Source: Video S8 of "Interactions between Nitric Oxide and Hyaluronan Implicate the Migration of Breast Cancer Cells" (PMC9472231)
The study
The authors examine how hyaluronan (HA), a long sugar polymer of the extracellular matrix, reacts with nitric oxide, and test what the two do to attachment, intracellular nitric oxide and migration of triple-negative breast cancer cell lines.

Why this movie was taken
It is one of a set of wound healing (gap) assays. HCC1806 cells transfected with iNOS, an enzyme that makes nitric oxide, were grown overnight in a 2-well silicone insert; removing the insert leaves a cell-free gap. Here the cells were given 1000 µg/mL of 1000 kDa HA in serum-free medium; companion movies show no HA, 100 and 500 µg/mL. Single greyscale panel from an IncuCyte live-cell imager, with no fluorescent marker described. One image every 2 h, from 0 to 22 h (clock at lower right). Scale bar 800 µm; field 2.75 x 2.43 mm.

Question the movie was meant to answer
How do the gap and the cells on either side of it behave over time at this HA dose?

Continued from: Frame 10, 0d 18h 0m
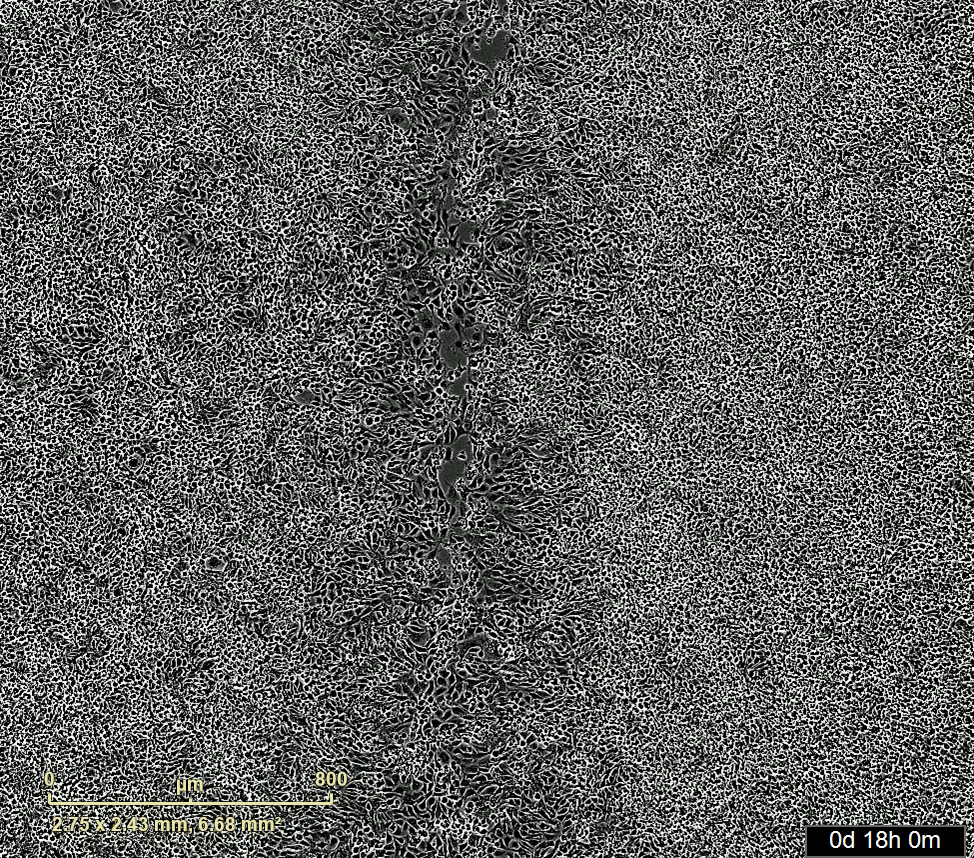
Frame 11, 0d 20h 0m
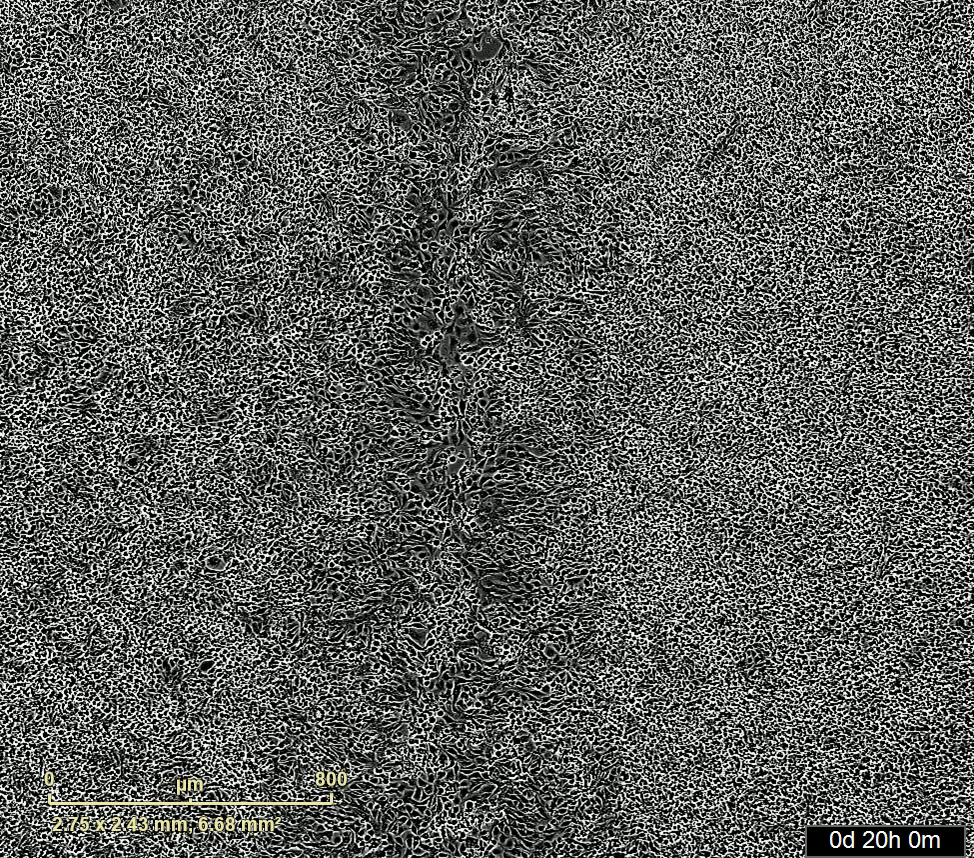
The two sheets have almost closed the gap: cells have covered most of the remaining pockets, leaving only small possible openings. The largest pocket has shrunk to a small patch around its bright body. The pocket below it and another in the upper seam are filled, and the topmost has lost roughly a quarter of its width. Around the once star-shaped cell, broad flat cells occupy much of the former opening, so spreading still seems to supplement crawling; very thin cells and bare substrate are hard to distinguish there.

The angular bright body keeps its place within about 10 µm, and a bright, rounded cell now sits beside it, roughly 30 µm nearer the left sheet. That cell may have come in with the closing edge and rounded up, perhaps to divide or die, or may be loosely held; 2 h between images cannot tell.

The persistent pale patch far behind the left front has filled in, but another, higher and nearer the seam, is still there after first standing out at 14 h. It has a clear outline and grainy centre and has shifted slightly toward the seam, so it is probably a very spread cell rather than a thinning spot. Elongated cells on both sides still point toward the seam, so contact has not yet erased their migratory alignment or restored tight packing.

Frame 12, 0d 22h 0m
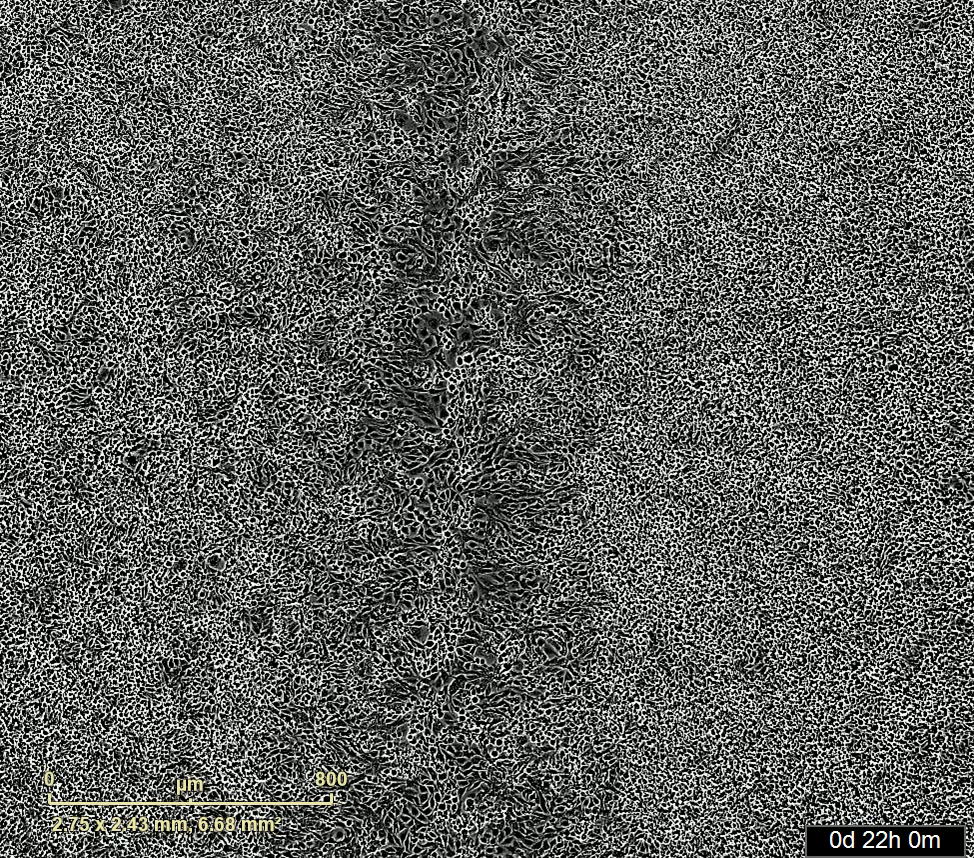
The two sheets have now joined into an essentially continuous layer, with no clear opening left along the former gap. Cells have covered the topmost pocket, where one or more pale, thin cells now lie, and the patch around the bright body; the broad flat cells around the once star-shaped cell occupy less area as smaller neighbours fill in. A few pale patches there could still be very thin cells or tiny bare spots.

Two or three bright, rounded cells now stand out beside that area. They may be dividing, dying or loosely attached, and no daughter pairs can be followed. Neither the angular bright body nor the rounded cell beside it can be recognised in its former place; a round cell lies roughly 115 µm from where the rounded one was, but I cannot say it is the same.

Cells at the seam remain larger and elongated across it, while the far right stays packed, so covering the substrate has outpaced the return to normal density. Most of the gap closed well before now, with about 95% of the bare area covered by 16 h. An average over the full 22 h would therefore understate the speed: the open margins mostly advanced about 10 µm per hour per side. This hyaluronan dose permits closure, but whether it changes the speed needs the companion movies.

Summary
Two sheets of HCC1806 cells closed a gap mostly 300 to 430 µm wide within 22 h, mainly by collective crawling and spreading. Free-edge cells probably polarised and gripped the substrate, while followers loosened and elongated behind them. The right margin led in the first 2 h (median about 25 µm, against 14 µm on the left); by 4 to 6 h the left had caught up in pace and did slightly more of the work. By 6 h most of the gap was 130 to 315 µm wide. First contacts came at about 10 h where the strip was narrow, but some proved incomplete, with slits still open at 12 h. By 14 h bridges had cut the strip into several stretches, and by 16 h the longest of these had split too and about 95% of the bare area was covered. The remaining pockets shrank until no clear opening remained at 22 h. Margins still facing bare substrate advanced about 10 to 11 µm per hour per side, with a brief dip to 7 to 8 between 10 and 12 h that did not last. An isolated star-shaped cell in the gap seems to have flattened as the sheets reached it, so spreading added to crawling. Cells around the seam were still larger and more elongated than those in the far right sheet, so coverage returned before packing did. Division may have helped, but it could not be tracked. Junctions, actin, nitric oxide and hyaluronan were not visible.

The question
At 1000 µg/mL hyaluronan, the cell-free gap narrows from both sides, breaks into pockets and closes. Cells beside it change from tightly packed to elongated and loosely arranged, many pointing toward the gap, and remain partly so after contact. The movie answers this descriptive question clearly: 0 and 6 h show both margins advancing, 12 to 16 h show narrowing and bridging, and 22 h shows closure, apart from possible tiny bare spots. It only partly answers what the dose does. Migration is not blocked, and the companion movies give no sign that it is slowed: measured the same way, the untreated, 100 and 500 µg/mL gaps advanced at about 7, 10 and 9 µm per hour per side and still had a few per cent of their bare area open at 22 h. That is one field per dose, with different starting widths (the 100 and 500 µg/mL gaps were wider, the untreated one slightly narrower) and doses assigned by file order, so a true speeding up needs replicates. The role of nitric oxide needs cells without iNOS activity.

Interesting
First, loosening and elongation spread backward from the fronts, and at 22 h a band about 350 to 420 µm deep on the right still borders tightly packed cells. This could be a wave of pulling or unjamming. I am confident of the pattern, but not the cause. Velocity mapping, traction microscopy and E-cadherin or myosin inhibition would test it.

Second, advance varied locally: the left margin started more slowly, and the left wall of the lower bay barely moved from 10 to 14 h while its neighbours advanced. Uneven adhesion, insert damage or a lack of leaders could explain this. I am fairly sure of the lag. Replicate gaps, viability dyes and patterned substrates would help.

Third, most of the round bodies attached in the gap were no longer recognisable after cells covered it. They may have been engulfed, pushed aside, buried or reattached as spread cells. I am unsure which. Labelled bodies, a death marker and confocal imaging every few minutes could distinguish these.

